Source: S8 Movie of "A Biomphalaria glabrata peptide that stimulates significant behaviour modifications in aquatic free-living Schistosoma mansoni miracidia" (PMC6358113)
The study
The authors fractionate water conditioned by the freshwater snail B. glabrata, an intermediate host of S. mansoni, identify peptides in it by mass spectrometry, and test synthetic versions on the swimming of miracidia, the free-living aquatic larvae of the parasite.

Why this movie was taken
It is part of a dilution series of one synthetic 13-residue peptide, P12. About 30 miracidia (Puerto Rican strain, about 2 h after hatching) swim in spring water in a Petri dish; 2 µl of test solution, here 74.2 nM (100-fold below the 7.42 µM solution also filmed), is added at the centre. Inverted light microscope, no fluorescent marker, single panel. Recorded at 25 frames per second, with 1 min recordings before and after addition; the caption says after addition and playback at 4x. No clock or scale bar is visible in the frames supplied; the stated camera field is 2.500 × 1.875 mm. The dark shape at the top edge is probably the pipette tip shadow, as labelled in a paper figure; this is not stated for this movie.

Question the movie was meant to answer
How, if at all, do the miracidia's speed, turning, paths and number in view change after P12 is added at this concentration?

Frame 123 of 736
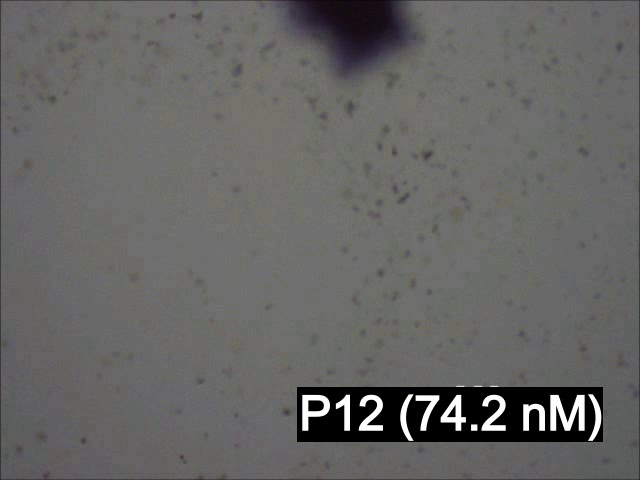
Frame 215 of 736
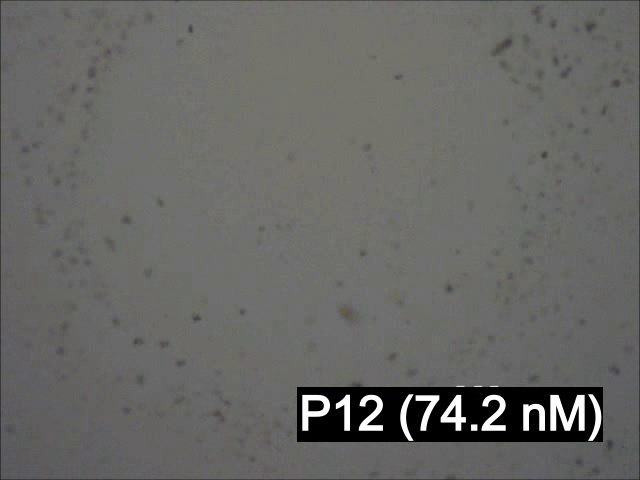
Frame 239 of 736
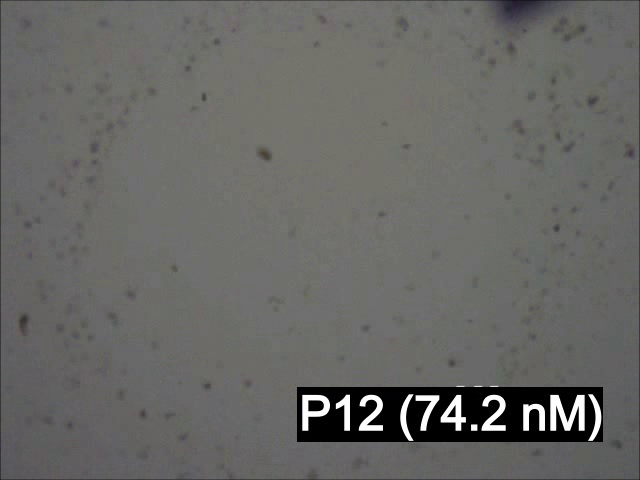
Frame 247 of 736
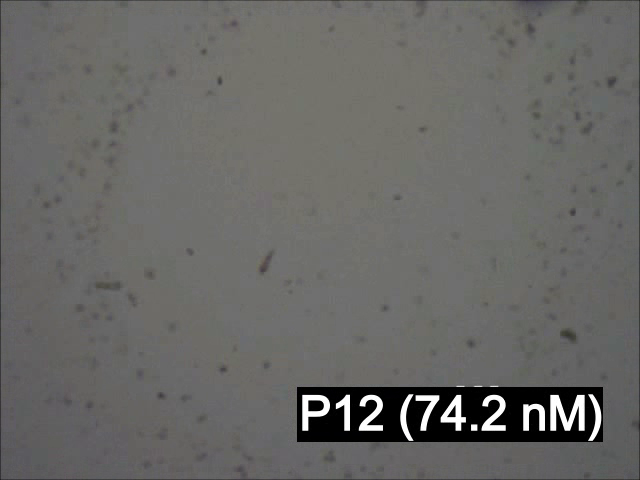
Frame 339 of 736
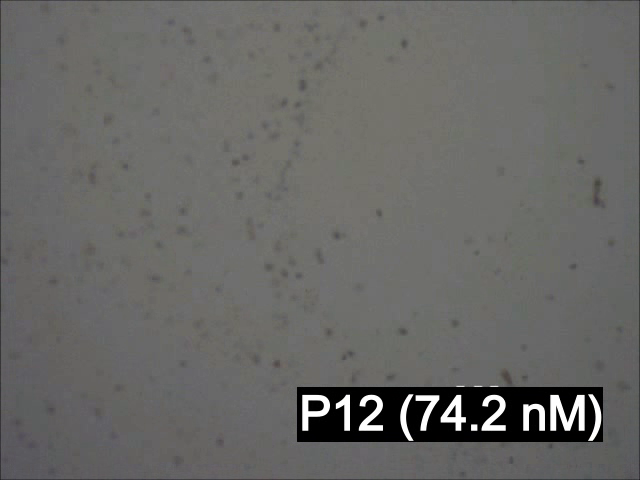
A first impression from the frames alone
The response seems to switch on within seconds and fade within about a minute. Seen: linked larvae advance at about 1.8 mm/s before the drop and about 1 mm/s with heading changes of 70-100 degrees soon after. In nearly still views they then reach about 1.4 mm/s (639-669) and 1.5 mm/s with changes near 30 degrees (715-735). Inference: a low dose may fall below threshold by dilution, the larvae may adapt, or different, unexposed larvae may be replacing exposed ones. A single average over the whole period after addition would hide this. No water-drop control was seen, so P12 is the likely cause, not a proven one.

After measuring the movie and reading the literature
Larvae's response stays local; fading is unproven
In one movie, parasite larvae at the site of a drop of dilute snail peptide slow down and turn more within seconds, but much of the apparent recovery comes from the camera moving to places where larvae swim straight, so fading at the site itself is suggested and not shown.

Untested first: no water-drop movie was supplied and no individual could be followed throughout, so cause and mechanism stay open.

Miracidia find snails partly by turning more when they meet host chemicals. The first reader proposed that at 74.2 nM P12 this switches on in seconds and fades within a minute. The onset is seen; the fading is not established.

Before the drop, 5 tracks average 1.79 mm/s with 17 degree turns per 0.32 s step. From 2 to 26 s after it, 34 tracks at the cleared patch average 1.16 mm/s and 53 degrees (p=0.007 and 0.039). The quoted late values are about right: 1.45 and 1.62 mm/s in the last two views.

The trap is the stage. It moves often after the drop, and some later views do not show the patch. At 45-80 s, 8 of 8 off-patch tracks are nearly straight (11 degrees or less), averaging 1.84 mm/s; at the patch 1 of 9 is, averaging 1.15 mm/s (p=0.0016 speed, 0.0002 turn). So place explains much of what looks like time. All views together give a significant recovery (p=0.004 speed, 0.014 turn); patch views alone do not (p=0.078 and 0.21).

Several measurements lean the other way. At the patch, nearly straight tracks go from 5 of 34 to 5 of 12, 1 of 9 and finally 5 of 11. Speed after 80 s is higher (p=0.03, cut chosen afterwards). Late patch turning is not distinguishable from pre-drop (p=0.27), though speed is lower (p=0.024). A real, uneven decay is therefore possible.

Other doses help only partly. At 7.42 uM speed falls from about 2.1 mm/s (2 tracks), rises partly from 0.64 to about 0.9 after 33 s, and ends at 0.58-0.80, with no overall trend (p=0.17). At 0.742 uM it declines further (p=0.013), with near-stationary bodies included. Neither returns to pre-drop speed. The clearing itself is mechanical, since an Oncomelania drop makes one too; that movie has too few larvae to act as a behavioural control.

The paper reports the averaged effect at this dilution (S3 Table; Fig 5) and expects diffusion; no time or position split was found in what could be read. It reports that swimming has ended by 30 min, which any recovery must be reconciled with. Later work shows that P12 acts only as a gradient and that larvae turn more on leaving the cue. A local response is thus already known.

Verdict: rapid local response seen in one movie; decay suggested, not shown. A fixed stage, every frame and water drops would decide.

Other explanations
1. True fading by dilution or flattening of the gradient, about 30%. For: last views 1.45-1.62 mm/s; 5 of 11 tracks nearly straight; published P12 responses need a gradient. Against: patch-only trend not significant; 59-71 s is as slow as the start (1.15 mm/s, 9 tracks).
2. Sensory adaptation, about 5%. For: at 7.42 uM step speed rises partly, from 0.64 mm/s at 26-33 s to about 0.9 at 53-126 s, before 0.58-0.80 at 129-134 s. Against: it stays far below the pre-drop 2.1 mm/s and has no overall trend (495 tracks, rho 0.06, p=0.17); at 0.742 uM speed falls further (63 tracks, rho -0.31, p=0.013). No individual is followed long enough to test it.
3. Exchange of exposed for naive larvae, about 5%. For: larvae per frame in patch views are 3.6-4.8 in the 151-203 and 255-273 views and 1.8-2.5 after 59 s. Against: stage position also changes the count; identities cannot be followed.
4. The drop itself, without P12, about 5%. For: the Oncomelania drop also clears debris; 6 of 10 post-drop tracks there are slow (0.15-0.82 mm/s), some perhaps debris or filaments. Against, weakly: 4 of 10 are fast and straight (1.30-2.17 mm/s, 1-15 deg). Not excluded.

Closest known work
PMC12704881 (opened, passages), nearest: P12 and snail water change swimming only as gradients; larvae turn more on leaving the cue region; small differences just after uniform exposure are lost by 30 min. Same: P12 and a local turning response. Differs: agarose gradients, 1 mg/ml P12 casts, longer times. Left as new: only a possible decay within about 100 s after a 74 nM drop, which is not shown here. PMC6358113 (opened): the source, with before/after averages. PMC9114394 (opened, passages): same drop assay with other peptides, 1 min recordings, no time course in the passages read. PMC7369018, PMC9589101 and PMC6744689: seen in search lists only, not opened.

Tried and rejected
Phase correlation without removing the fixed pattern gave no stage shifts; replaced by cross-correlation after removing it. Single-frame detection gave few larvae and many static debris tracks; replaced by a dish-coordinate background. The pooled time trend was significant but did not survive keeping patch views only. Oncomelania tracking gave 3 tracks before and 10 after, too few to test. The Theba control shows hardly any larvae in the 16 frames viewed; tracking was not tried. The 0.742 uM movie was read every third frame and its tracks include near-stationary bodies, so its speeds are qualitative. My first draft said no recovery at 7.42 uM; the bins show a partial rise, so that claim is narrowed.

